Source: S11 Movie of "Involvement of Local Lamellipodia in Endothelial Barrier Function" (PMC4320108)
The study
The authors film cultured human umbilical vein endothelial cells (HUVEC) by time-lapse fluorescence microscopy, follow protrusions at the cell edges, and compare them with measurements of how leaky the cell layer is. They test drugs and the small GTPase Rac1.

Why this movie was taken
It compares cells transfected with one of three plasmids: GFP alone (control), GFP-Rac1-WT (wild-type Rac1 fused to GFP, overexpressed), or GFP-Rac1-DN (T17N, dominant negative). The grey signal is GFP or the GFP fusion protein; there is no separate actin or membrane marker. Not every cell expresses the construct, so dark areas may contain unlabelled cells. Imaged about 16 h after transfection. The clips appear to play one after another, introduced by title cards (the first reads "A. HUVEC Expressing GFP"); the order of the later clips is presumed from the caption. Each set covers 10 min, with a printed clock in minutes; frames were typically 15 s apart. Scale bar 20 µm.

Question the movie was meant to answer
Does changing Rac1 alter the protrusions at the cell edges, and if so, in their kind, number, size or duration?

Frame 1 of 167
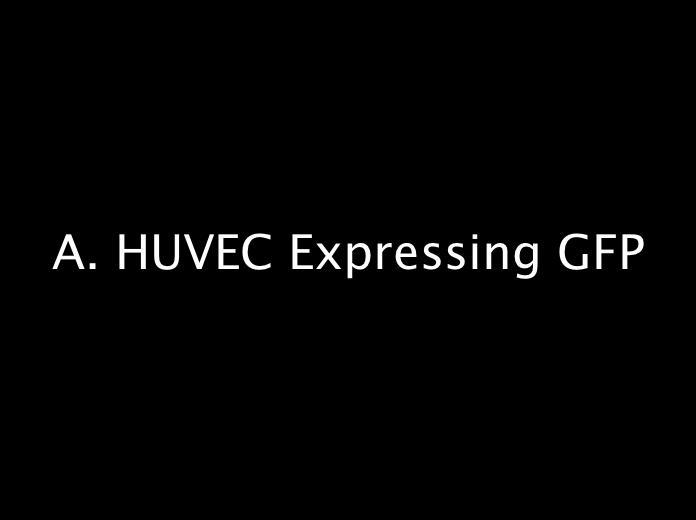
Human umbilical vein endothelial cells line vessels as a thin sheet, and the sheet's leakiness depends on how well neighbouring cells overlap and stay joined through VE-cadherin junctions tied to cortical actin. From other work, their edges are not static: Arp2/3-driven branched actin pushes out flat lamellipodia, which then stall, ruffle or are pulled back by actomyosin, and such protrusions are thought to help close small gaps between cells. Rac1 is a main switch for this. When GTP-bound, it activates the WAVE complex and thus Arp2/3. The T17N mutant binds exchange factors without passing on the signal, so it starves endogenous Rac1 of activation, whereas extra wild-type Rac1 enlarges the pool that can be activated but is not itself locked on.

The experiment asks whether shifting Rac1 in either direction changes the kind, number, size or duration of protrusions. GFP alone should fill the cytoplasm and report the cell outline, giving the baseline with endogenous Rac1 untouched, apart from any effect of transfection itself.

No cell is visible yet: the opening card only announces the GFP control, so the state of these cells' edges and junctions cannot be judged at this point.

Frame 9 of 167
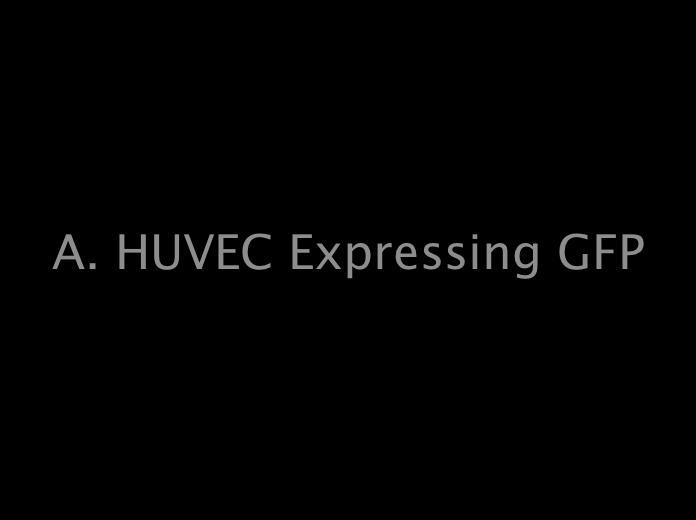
The GFP-control endothelial cells are still not in view. Only the title card is fading, so this interval says nothing about their edges, junctions or GFP level, and the fade must not be read as a loss of fluorescence. No biological time has been sampled yet, since the printed 10 min clock has not appeared.

When the cells do appear, the baseline to establish is how often an edge with normal Rac1 activity advances, how far it reaches, and how long it lasts before it stalls or withdraws. Because soluble GFP reports cytoplasmic volume, a thin lamellipodium will probably look dim and a ruffle or fold brighter simply because it is thicker, so brightness at the edge should not be taken as a measure of actin or Rac1 activity.

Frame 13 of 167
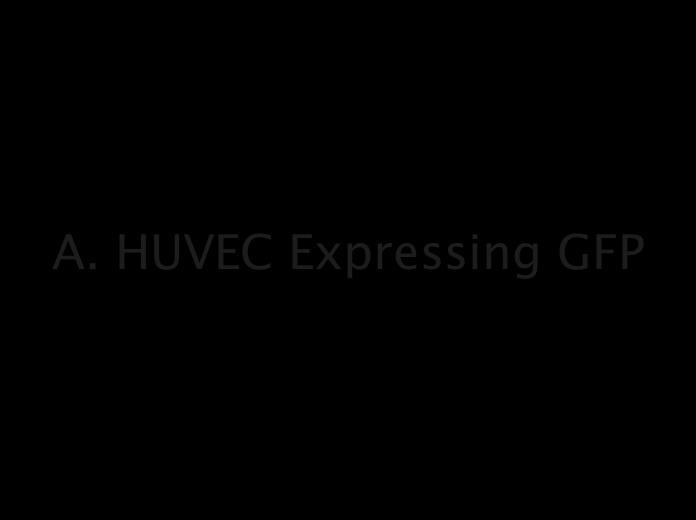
The GFP-control endothelial cells have still not appeared: the title card has almost faded out, and even with the frame brightened no cell outline or GFP signal lies behind it. Nothing about their edges, junctions or Rac1 activity can be concluded from this interval, and the 10 min clock has not yet started.

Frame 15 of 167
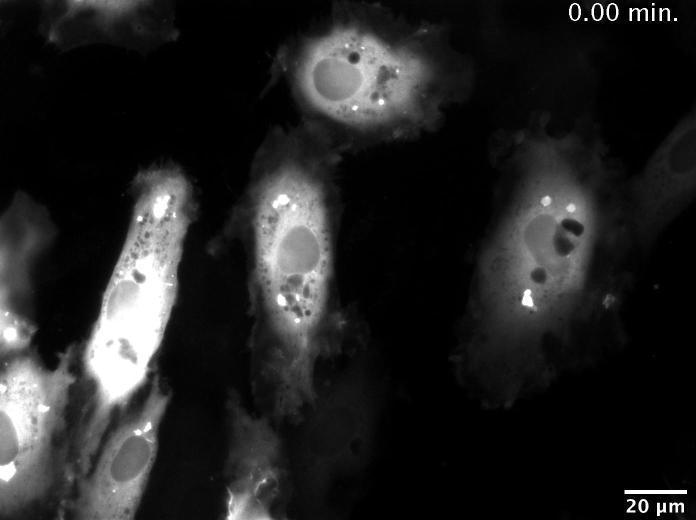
The GFP-control endothelial cells are now in view at 0.00 min, spread flat with a thick body around the nucleus and a thin surrounding skirt. Soluble GFP reports local thickness: it is strong over the cell body and faint in the ragged margins, which supports the earlier expectation that thin lamellae would look dim. Those jagged margins, clearest around the broad cell and at the lower end of the central one, are where Rac1-driven lamellipodia would be expected, but one time point cannot show which edges are advancing or retracting.

GFP level differs greatly between cells, probably because plasmid uptake varies, so faint edges may be missed in weak expressers. Round dark compartments that exclude GFP are probably vacuoles. The bright clumps could be GFP aggregates, lysosomes or transfection debris, so neither should be read as Rac1-related. The dark spaces may hold unlabelled neighbours, so they are not necessarily gaps in the monolayer.

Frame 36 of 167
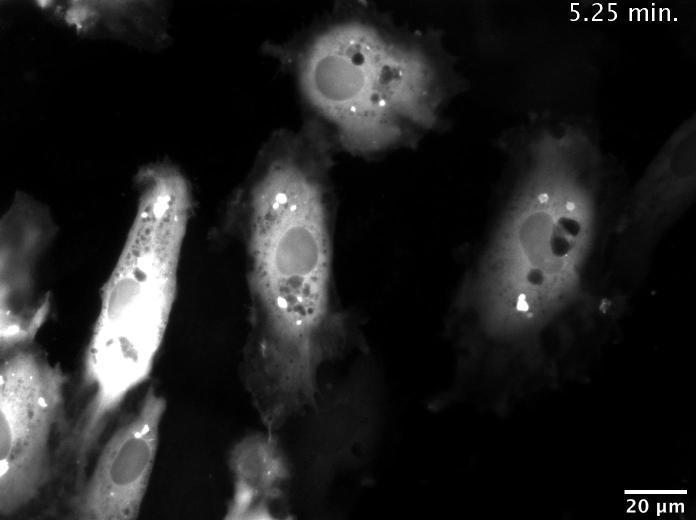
The control endothelial cells remodel their edges locally within minutes while their nuclei and cell bodies hardly move, the first evidence here of the baseline with endogenous Rac1. In the uppermost cell, the thin lower margin folds into a bright ruffle around 1.75–2.5 min. As it collapses, a cluster of small, round GFP-excluding spots appears in the same place (about 3–4.75 min), and a broader, thicker lobe fills the region by 5.25 min. This probably reflects Arp2/3-driven protrusion that adheres poorly, lifts and folds back. The spots may be macropinosomes, which in other cells form when cup-shaped ruffles close (PMC4179697), though thin spots would look similar. The brightening reports thickness, not Rac1 activity. Meanwhile the broad cell pushes a pointed process with a bright, folded tip roughly 10 µm out from one lower corner, so advance is confined to part of its perimeter.

Withdrawal happens alongside. The cell below the central one loses its ragged upper lamella within about 1.5 min, then slowly thickens and draws back its end. From about 3.25 min the central cell extends a tapering process from its lower lamella toward this end, reaching it as a thin strand by about 5 min, so the strand is a new protrusion, not a fibre left by retraction. Actomyosin pulling probably withdraws the other cell, but myosin and junctions are unlabelled, so neither contraction nor a barrier gap is shown.

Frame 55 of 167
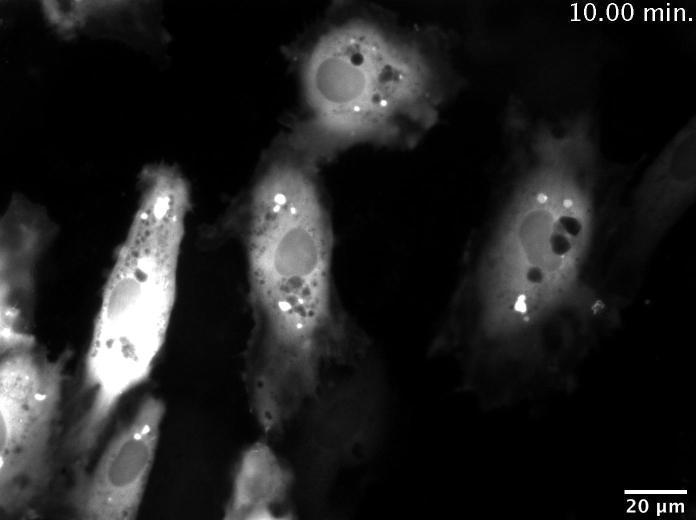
The control cells keep cycling between protrusion, ruffling and withdrawal while their bodies stay put, completing the 10 min baseline. The uppermost cell's thick lower lobe does not hold: ruffles brighten its rim around 6–6.75 min, then a thicker lamella spreads from beside it toward the central cell, advancing about 10 µm by 8 min. It runs over ground where the thin margins of the two cells already touched or overlapped at 0 min, so this is not their first contact. Its front then folds into a bright ridge that sweeps back about 10 µm by roughly 9 min, before a smoother sheet bridges the cells at 10 min. This probably reflects local Rac1–Arp2/3 activity relocating along the edge, with weak adhesion letting the front fold; a VE-cadherin junction cannot be inferred.

Protrusions elsewhere are short-lived. At the left, a pointed flap collapses by about 7.5 min as the cell beneath extends jagged processes nearby, and the broad cell has withdrawn its corner process by the end. In the central cell's lower lamella, a ring-shaped ruffle near 6.75 min gives way to a round GFP-excluding spot by about 7.5 min that remains to 10 min; a second ruffle near the tip is followed by another spot by about 9 min. This sequence fits ruffles closing into macropinosomes, although no fluid uptake is labelled.

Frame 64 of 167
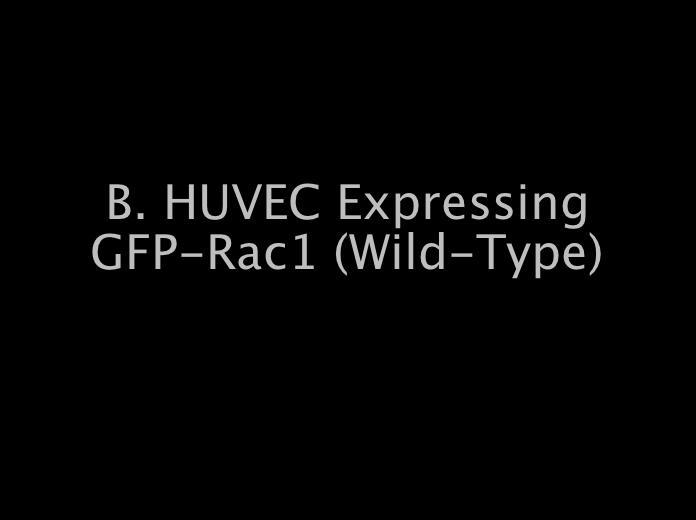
The control endothelial cells have left view and no cell overexpressing wild-type Rac1 is visible yet. The card confirms that this condition comes second, but nothing about its edges can be judged, and these will be different cells, not the control cells after a treatment.

The reporter now changes meaning. From other work, Rac1 carries a lipid tail and a polybasic tail: RhoGDI holds much of it in the cytosol in the GDP-bound state, while some inserts into the plasma membrane and some can enter the nucleus. GFP-Rac1 should therefore mark membrane folds and ruffles more strongly than soluble GFP does, but it reports where the protein is, not whether it is GTP-bound.

If exchange factors can activate the extra pool, lamellipodia might become more frequent, broader or longer lasting than the brief, local control protrusions; if exchange factors or RhoGDI are limiting, the change could be small. Better edge visibility alone could mimic an increase.

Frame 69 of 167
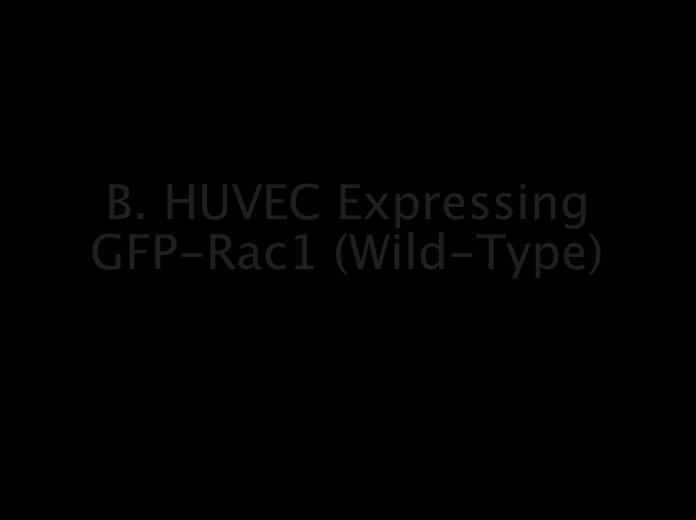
The endothelial cells overexpressing wild-type Rac1 are still out of view: only the title card is fading, and brightening the frame reveals no cell behind it. This interval therefore adds nothing about how extra Rac1 affects the edges, and the 10 min clock for this condition has not started.

When the cells appear, the useful comparison is with what the control cells did: small parts of the perimeter advanced, often ruffled, and withdrew within minutes while the cell bodies stayed in place. A real effect of the larger Rac1 pool would probably show as more of the perimeter protruding at once, or as lamellipodia that persist longer before folding back. Because these cells will have been expressing the construct for about 16 h, their starting shape could already differ, so a broadly spread outline at 0 min would reflect accumulated remodelling as well as current protrusion.

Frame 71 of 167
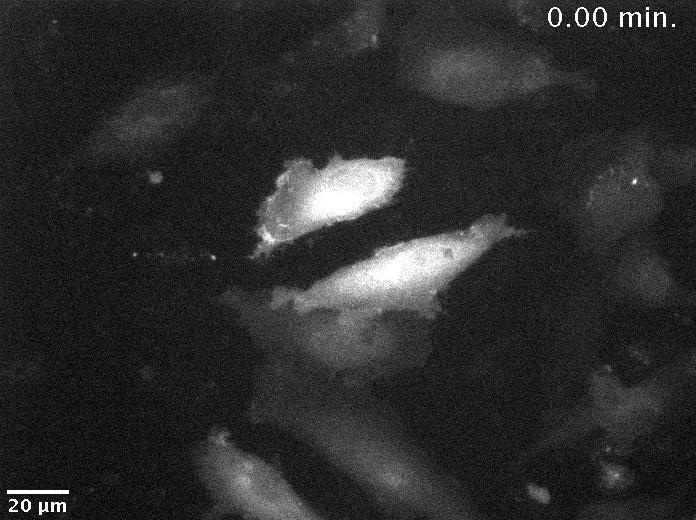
The endothelial cells overexpressing wild-type Rac1 come into view at 0.00 min, and after about 16 h of expression they are not uniformly spread. The two strongest expressers are elongated, with ragged margins at only parts of their perimeter and fairly smooth edges facing each other. They therefore lack the all-round lamellipodial skirt that locked-on Rac1 often induces in other work, which fits extra Rac1 still depending on local exchange factors, though one time point cannot show activity.

GFP-Rac1 is intense over the cell bodies, probably from thickness plus a large cytosolic and perhaps nuclear pool. The upper cell also has a thin lamella at one end with a bright, scalloped rim and short bright folds, likely ruffles where membrane stacks up; this does not show GTP-loading. The lower cell carries jagged processes at both ends and overlaps a much dimmer neighbour. Expression varies widely, so Rac1 dose differs between cells, and the dark strip between the bright pair may hold an unlabelled cell.

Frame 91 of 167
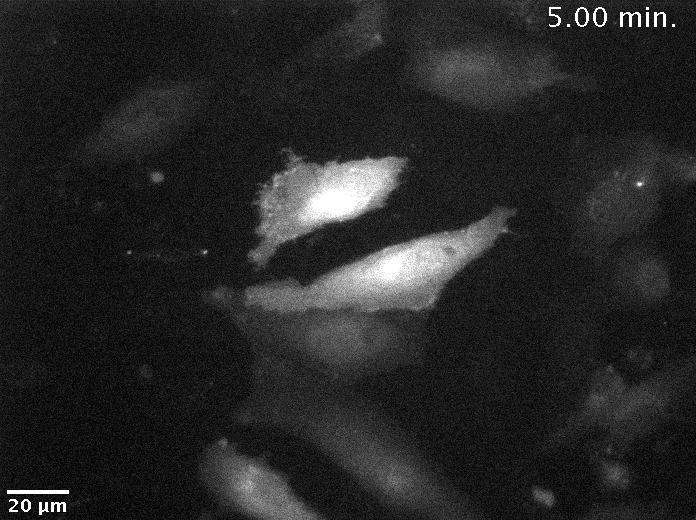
The cell with extra wild-type Rac1 builds one sustained protrusion instead of spreading all round. The lower bright cell pushes a flat lamella from one end, over or alongside its dim neighbour. It gains roughly 8 µm, mostly between 1.5 and 4 min, then nearly stalls without folding back. This probably reflects Arp2/3-driven growth stabilised by adhesion. It outlasts many control flaps, but one cell cannot establish longer duration, and its reach is no greater than that of the control cell's pointed process.

The same cell's ragged flank beside that neighbour becomes a smoother edge, with a brighter rim near its corner by 3.25–5 min. The bays between its small processes seem to fill in; the rim may be a fold or overlap.

The upper cell ruffles repeatedly without net gain in spread area. A strong fold at the corner nearer the lower cell flattens over the first 1.5 min, and the corner broadens into a short strap. Another fold, at the opposite corner, peaks near 1.75 min and is gone by 2.5 min; from there a thin, curled process grows about 3 µm by 3.25 min and then holds, so at least this spike is a new protrusion. Cell bodies stay put and most of the facing edges remain quiet, so activity is still local despite the larger Rac1 pool.

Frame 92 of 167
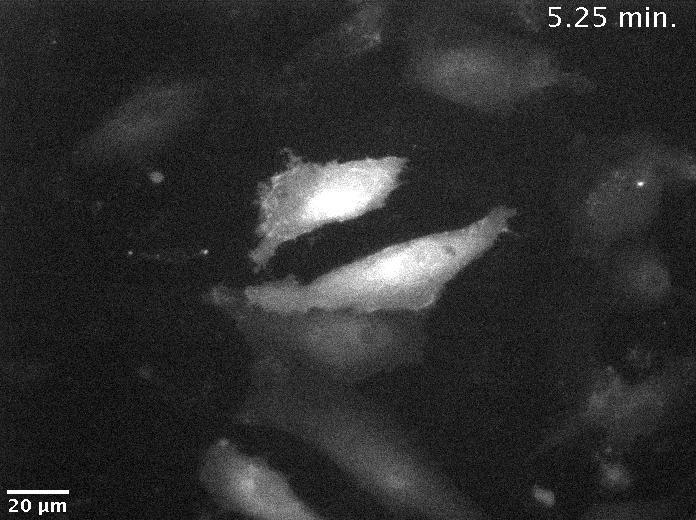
The cells overexpressing wild-type Rac1 barely change over these 15 s, which is expected because even a quick lamellipodium would move only a micrometre or so in that time. The lower cell's broad lamella holds its front without advancing or folding back. This extends the stall slightly and fits growth balanced by retrograde flow or membrane tension while adhesions hold the sheet down, though neither is labelled.

The only candidate for new activity is a small bump, about 1 µm high, rising on the side of that lamella toward the upper cell. It could be the start of a lateral protrusion or a small ruffle, but one frame cannot separate either from flicker. The upper cell keeps its scalloped, finely spiked margin, with only small shifts in its folds and no net advance. The slight overall brightening includes the background, so it does not indicate more GFP-Rac1 at the edges.

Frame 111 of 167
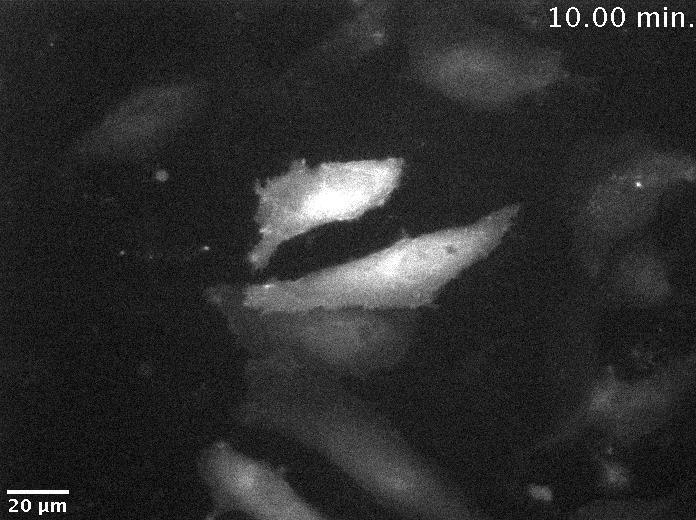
The cell with extra wild-type Rac1 keeps its broad lamella to 10 min: the front neither advances much nor folds back, so the protrusion outlasts its growth phase by over 5 min. Adhesions probably hold it while actin assembly balances retrograde flow. The small side bump from the last note persists to about 6.75 min, then is lost as the stepped edge between lamella and cell body smooths into a straight taper by 7.5 min; local filling-in or tension along the edge could explain this. A bright spot near the lamella's tip at 10 min is probably a new ruffle or fold, not evidence of Rac1 activation.

The edge facing the upper cell is no longer entirely quiet, since a tiny projection appears there by 8.5 min and becomes a short spike. The upper cell moves its activity between corners: the strap nearer the lower cell lengthens by 2–3 µm by about 6 min, then slips back slightly, while the curled process at the opposite corner retracts by about 8.5 min. Its spread area barely changes, so these advances and withdrawals balance. Extra Rac1 therefore still permits local, mixed behaviour here; longer-lived protrusions remain a possibility, not a demonstrated effect.

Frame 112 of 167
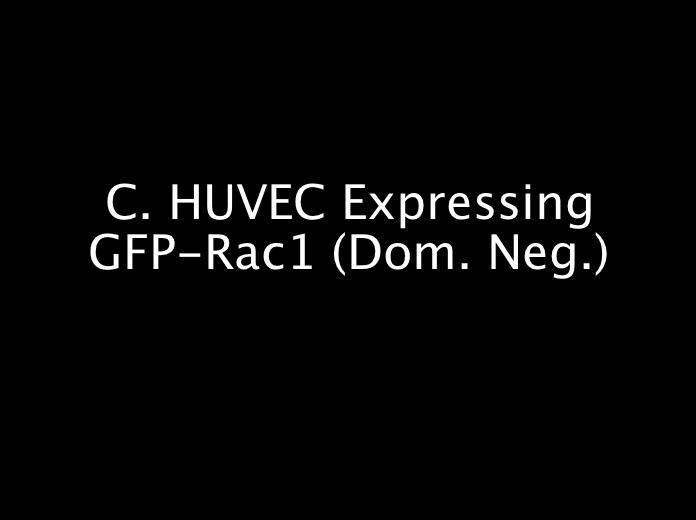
The wild-type Rac1 cells have left view and no dominant-negative cell has appeared. The card confirms that this condition comes third, in different cells, so nothing about their edges can be judged yet.

From other work, T17N binds nucleotide poorly and holds exchange factors in unproductive complexes, so its effect depends on its level relative to those factors. It can also tie up factors shared with related GTPases, so a changed edge would not be purely a Rac1 effect. GFP now marks the blocking protein, and a bright rim would not mean active Rac1.

If endogenous Rac1 drives the control protrusions, strong expressers should make fewer, smaller or briefer lamellipodia. Thin spikes or retraction could remain, since formins and RhoA-driven contraction may continue or even increase. Incomplete block could leave some lamellipodia, and 16 h of expression may already have altered spreading.

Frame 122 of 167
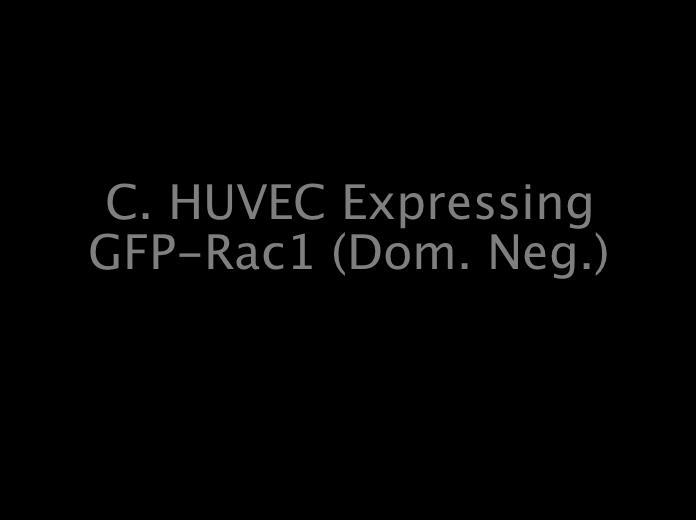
The endothelial cells expressing dominant-negative Rac1 are still out of view: only the title card is fading, so this interval says nothing about whether T17N has quietened their edges, and the 10 min clock for this condition has not started.

When they appear, the two earlier conditions set the comparison. Control cells made brief flaps and ruffles on small parts of the perimeter, while one cell with extra wild-type Rac1 held a broad lamella for minutes. If T17N blocks enough exchange-factor signalling, the clearest sign would be edges that neither advance as flat sheets nor ruffle over the full 10 min, most of all in the strongest expressers. Dim cells that still protrude would not argue against a role for Rac1, because their dose of the blocking protein may be too low. Lamellipodia persisting in bright cells would be more informative, pointing to an incomplete block or to Rac1-independent routes to Arp2/3.

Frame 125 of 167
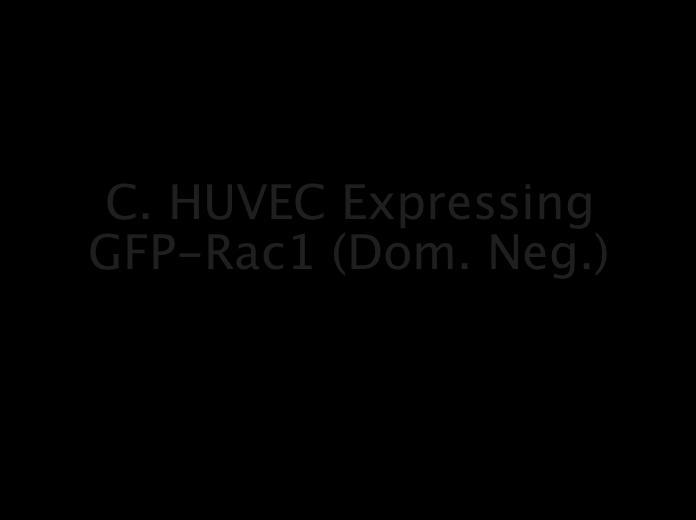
The endothelial cells expressing dominant-negative Rac1 have still not appeared: the title card has almost faded, and no cell outline shows behind it even with the frame brightened. The interval therefore says nothing about whether T17N quietens the edges, and the 10 min clock for this condition has not started.

One caution applies before the cells arrive. Because T17N has been present for about 16 h, any loss of lamellipodia will be a steady state, in which cells may already have spread less, altered their adhesions or compensated through other routes to Arp2/3. Quiet edges would thus fit a need for Rac1 signalling but would not separate a direct block of protrusion from these slower consequences, and unhealthy transfected cells could look similar.

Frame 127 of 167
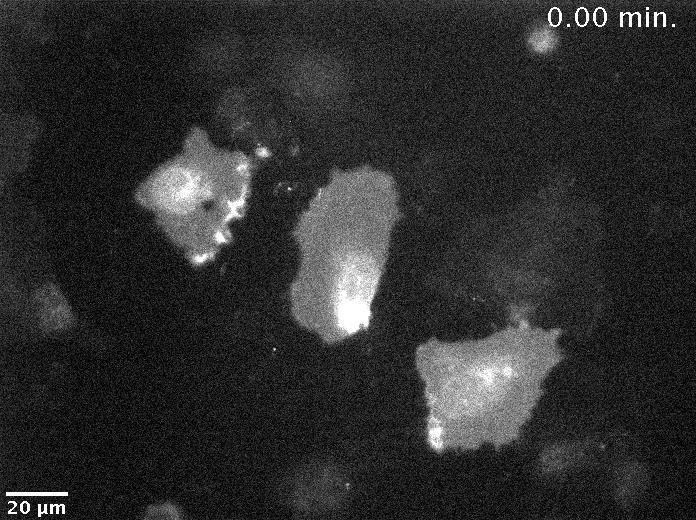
The endothelial cells expressing dominant-negative Rac1 come into view at 0.00 min, still attached and spread into flat sheets, so about 16 h of T17N has not made these three round up. Their outlines are compact, mostly finely toothed rather than carrying broad lobes, which would fit weakened lamellipodial growth, but one time point cannot show that edges are quiet. The lower cell's inward-curved upper edge, spanning two corners, probably reflects contractile tension between adhesions.

The margins are not featureless. The leftmost cell has bright, irregular clumps along one side, and the lower cell has a similar patch at one corner. These could be ruffles or stacked membrane, pointing to an incomplete block if they move, or static folds or aggregates. The central cell's very bright end is probably its thick, perinuclear body beside a thin lamella. Noise may hide faint margins, and surrounding dim cells probably express less blocking protein.

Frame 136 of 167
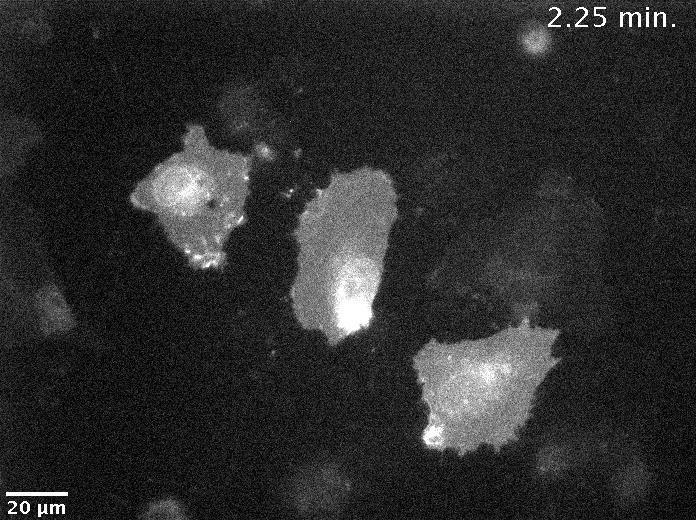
The cells expressing dominant-negative Rac1 still remodel their edges, but large flat sheets do not advance in this interval. In the leftmost cell, the bright clumps on the flank facing the central cell round up by 0.5 min. They then break into thin folds that gather at its lower end by 1.5–2.25 min as part of that flank draws in. Such fast reshaping makes static aggregates unlikely. It suggests membrane ruffling from an incomplete block or Rac1-independent actin assembly, although the rounded stage could be blebbing, and contraction could crumple the edge. This cell is not obviously dimmer than the others, so low dose is not an obvious explanation. Its opposite corner, facing away from the central cell, has begun to creep outward, by 1–2 µm.

Elsewhere, movement is small. The lower cell's corner patch reshapes into a ring-like fold and its corner shifts outward about 1 µm, while its margins become more finely spiked, possibly from microspikes or retraction fibres. The central cell is nearly still, with only slight changes at its lower margin. T17N thus has not abolished edge dynamics here; whether it shortens or shrinks protrusions remains open.

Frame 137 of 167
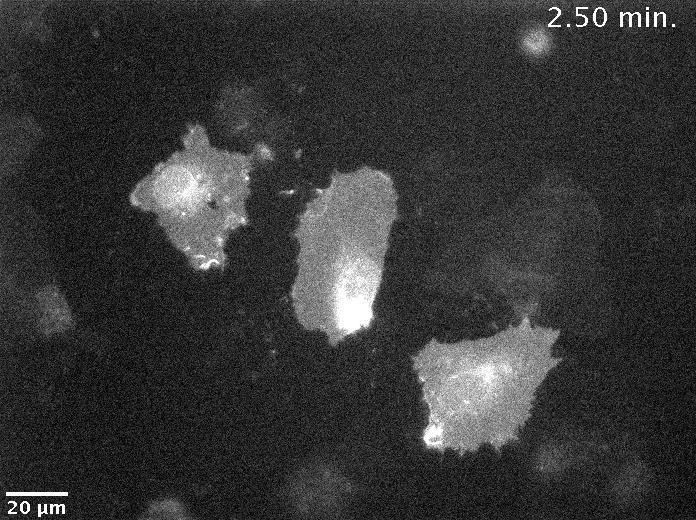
The dominant-negative Rac1 cells hardly change their outlines over these 15 s, but the leftmost cell keeps folding membrane at its lower end. The scattered bright spots there resolve into a sharp, curved ridge just inside the margin, while the short bright fold higher on the same flank dims to a small spot. Reshaping this quickly fits a ruffle better than a round bleb and further weakens the aggregate explanation. The edge gains no ground, however, so membrane is lifting or crumpling rather than spreading as an adherent sheet. Residual Rac1 activity, another route to Arp2/3 or contraction could each be responsible.

The central cell's broad margin stays put, and the lower cell keeps its corner fold and finely spiked edge. A small bright fragment in the space between the left and central cells becomes a short streak; it could be part of a thin membrane strand or loose debris, so it is not evidence of a new protrusion.

